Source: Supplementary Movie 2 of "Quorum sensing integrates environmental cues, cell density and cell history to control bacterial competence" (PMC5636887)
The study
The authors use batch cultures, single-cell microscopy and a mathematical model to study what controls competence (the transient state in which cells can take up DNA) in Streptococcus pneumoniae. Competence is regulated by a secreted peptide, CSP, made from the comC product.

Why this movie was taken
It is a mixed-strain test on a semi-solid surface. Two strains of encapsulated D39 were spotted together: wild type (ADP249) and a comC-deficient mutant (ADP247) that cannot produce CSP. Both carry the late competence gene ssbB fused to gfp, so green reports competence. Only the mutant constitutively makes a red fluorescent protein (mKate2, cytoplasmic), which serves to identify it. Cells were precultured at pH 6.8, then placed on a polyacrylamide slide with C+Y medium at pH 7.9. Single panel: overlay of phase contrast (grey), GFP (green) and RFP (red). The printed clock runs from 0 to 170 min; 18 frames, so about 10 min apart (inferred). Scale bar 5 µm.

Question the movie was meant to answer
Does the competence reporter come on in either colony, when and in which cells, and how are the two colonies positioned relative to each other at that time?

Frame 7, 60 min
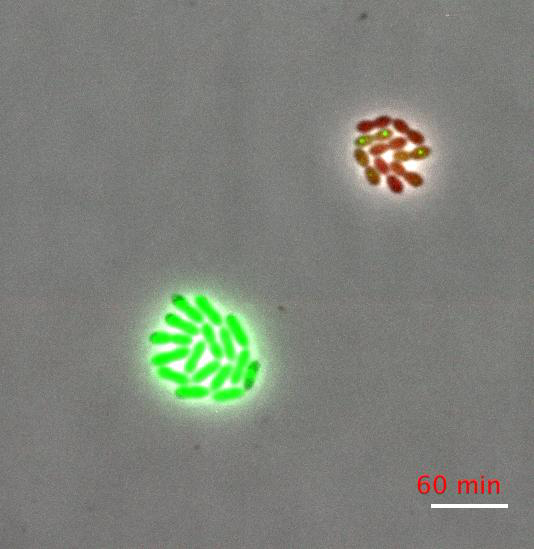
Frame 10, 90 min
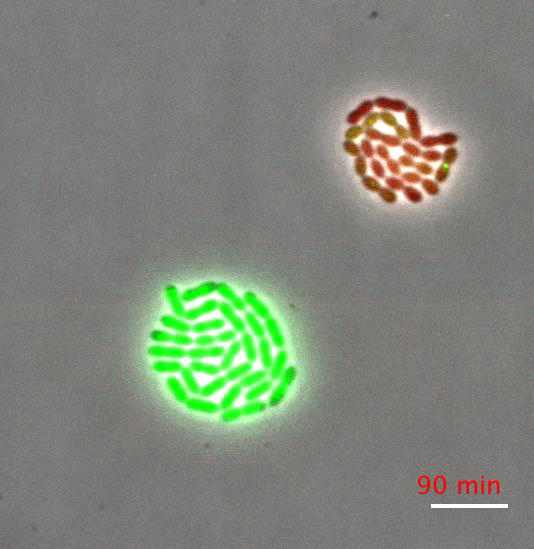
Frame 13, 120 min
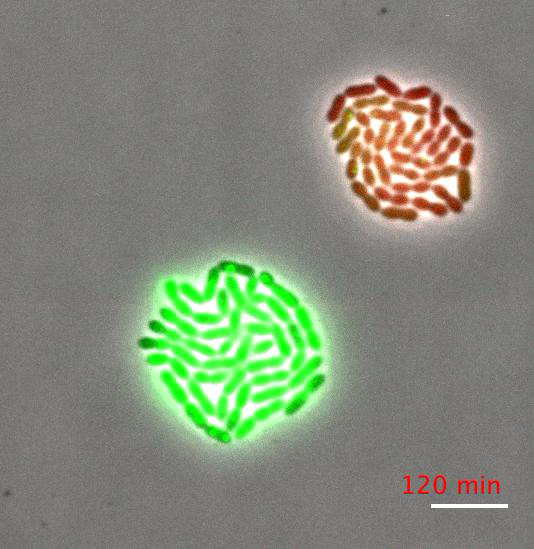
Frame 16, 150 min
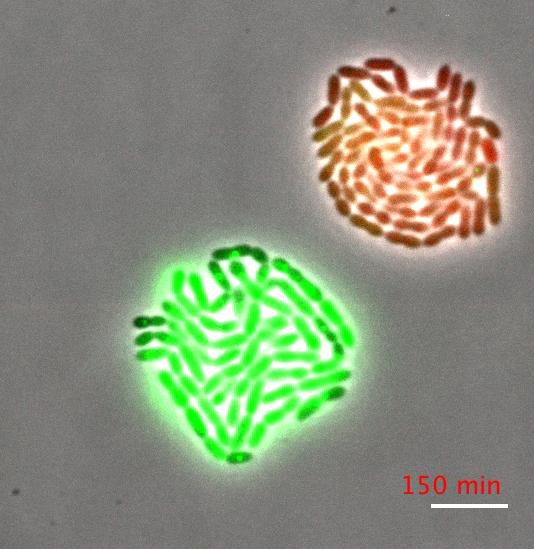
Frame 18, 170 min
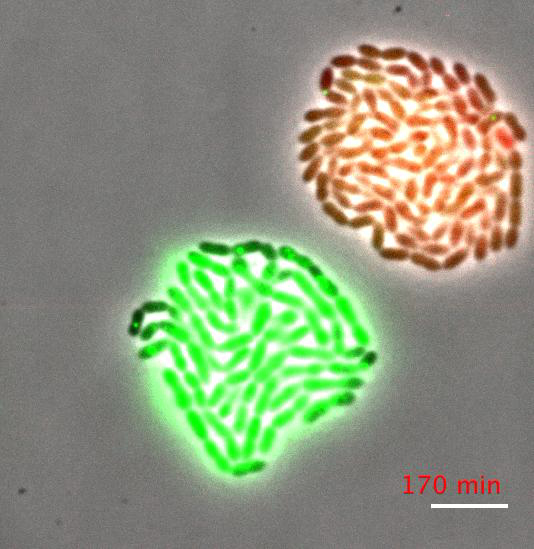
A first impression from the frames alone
Diffuse SsbB-GFP seems to disappear faster than growth alone would dilute it, while a focus remains. In the frames, the arc is largely bright at 110 min, has darkened with one bright focus by 120-130 min, and is nearly dark apart from the focus by 150 min. The colony grows far less than this apparent loss, by about half from 90 to 120 min and 1.3-fold from 120 to 150 min according to the notes. Dilution of a stable protein should only halve the signal per doubling. Inference: the diffuse pool may gather into the focus, be degraded, or be partitioned unequally, or these ends may grow much faster than the colony average. Display saturation hides the starting level, and edge cells receive less neighbour glow, so the excess loss is not proven.

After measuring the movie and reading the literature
Edge-cell competence signal fades roughly as cells grow
Some edge cells of the wild-type pneumococcus colony lose their diffuse green competence signal while a bright dot remains; in 4 of 6 followed cell lines the fall is close to growth dilution, in 2 of 6 it may be faster, and whether any protein is destroyed cannot be told from these display-clipped movies.

The tests that would settle this cannot be run here: there is no raw GFP, free-GFP reporter, bleaching control or transcription readout. The verdict on destruction of the protein is therefore 'cannot tell'.

When pneumococci leave competence, the SsbB already made must be diluted, clustered, shared unequally or destroyed. The first reader saw edge cells fade faster than dilution, leaving a bright dot.

The fading is real in the edge lineages followed. In the arc facing the mutant, raw median GFP falls from 186 at 110 min to 111 at 150 min with a lasting focus; the upper finger falls from 201 to 66 by 170 min, with a focus visible in four frames but not at 140 min. Cells remain phase-dark and the background is stable.

Is it faster than growth? I followed six edge lineages in two wild-type colonies. In 4 of 6 the fall of the median is close to dilution: three in Movie 5, with slopes of -1.11 to -1.20, and the unsaturated part of the upper finger, -1.16; dilution gives -1. Movie 5 is the cleaner case, with little clipping, 2.4- to 2.8-fold growth and signal down to about 0.35 in 50 min. One lineage there fades with no visible focus.

The remaining 2 of 6 speak the other way. The arc grew 1.48-fold while its signal fell to 0.53 uncorrected, or 0.36 after subtracting neighbour glow, against 0.68 expected. The second finger is slower than dilution uncorrected and faster when corrected. Integrated totals also fell in all three Movie 5 lineages, by 8-18% with one glow fit and 21-31% with the other. An added slow loss is therefore allowed.

Position matters as well. Constitutive red protein is 21-35% dimmer at the rim in the main movie and Movie 3. However, at the end of Movie 5 the red rim deficit is only 7% while the green one is about half, so geometry is not the whole story.

I judge dilution the main cause at 65%, with material extra loss at 30%. The stop in synthesis and the reason for the edge pattern are inferred. Foci were already visible at onset; unmasking as the diffuse signal drops is an inference.

The source paper analyses initiation, and Fig. 3 stops before this fading; two supplementary figures were read by caption only. Decline of SsbB as growth resumes is known from Western blots (PMC11708029), and lasting foci are known for DprA (PMC7665891). Only the per-lineage, edge-located course is left as new, and it is of modest interest.

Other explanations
1) Extra loss by proteolysis or bleaching on top of dilution: about 30% that it is material. For: arc slope -1.7 to -2.7; totals down in 3 of 3 Movie 5 lineages. Against: median slopes near -1 in 4 of 6, and totals depend on the glow fit (0.69 versus 0.92 for lineage A). Bleaching cannot be separated from proteolysis.
2) Gathering into the focus: about 15% as main cause in the arc. For: arc uncorrected total x0.97 while the diffuse median halves. Against: lineage C fades without a focus; foci were present at onset (frame 5). Focus mass is clipped, so untested.
3) Unequal partition at division: about 10%. For: second finger, dim tip beside bright sister, frames 13-14 (about 150 versus 220-245), 1 pair seen. Against: glow rises toward the colony; sisters were not compared systematically.
4) Geometry or display alone: below 5%. Movie 5 medians fall to a third almost without clipping, and GFP rim deficit exceeds the red one at frame 24.
5) Lysis or defocus: below 3%; phase remains dark and sharp.

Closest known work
Nearest: PMC11708029 (opened). Western blots show SsbB peaking about 20 min after CSP and falling as cells resume growth; lower stability is raised as one possibility. Same: post-competence decline of SsbB. Left as new: only its per-lineage course and edge position in microcolonies.
PMC7665891 (opened): DprA-GFP is stable to 90 min and its polar foci persist after shut-off. Same: a late-competence focus outlasting competence; different protein.
PMC7350252 (opened): live pneumococci in microfluidics; an FtsZ-GFP fusion is lost by dilution over divisions; different reporter.
PMC3661451 (opened): rapid shut-off of late transcription using an ssbB reporter; no imaging.
PMC3128108 (opened): SsbB is abundant and protects internalized ssDNA; no SsbB-GFP imaging passage matched my terms.

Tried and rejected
Colony-wide growth as the reference for the finger: rejected (tip lineage x2.36). Early finger totals (frames 11-14): rejected, 15-49% clipped and traced length fell from 40 to 36 px between frames 13 and 15, suggesting tracing error; the unsaturated test therefore starts after most of the finger's fall. Bulk colony GFP total in Movie 5: interior clipped. Rim/interior GFP alone: confounded by the red rim deficit. Glow factor 1.5 makes main-movie estimates unstable (upper-finger lower quartile x0.08), so it is only a bound. A first sensitivity script gave no output and was rerun as a check. Earlier draft claims that loss half-life must be several hours, and that the finger focus stayed throughout, are withdrawn.

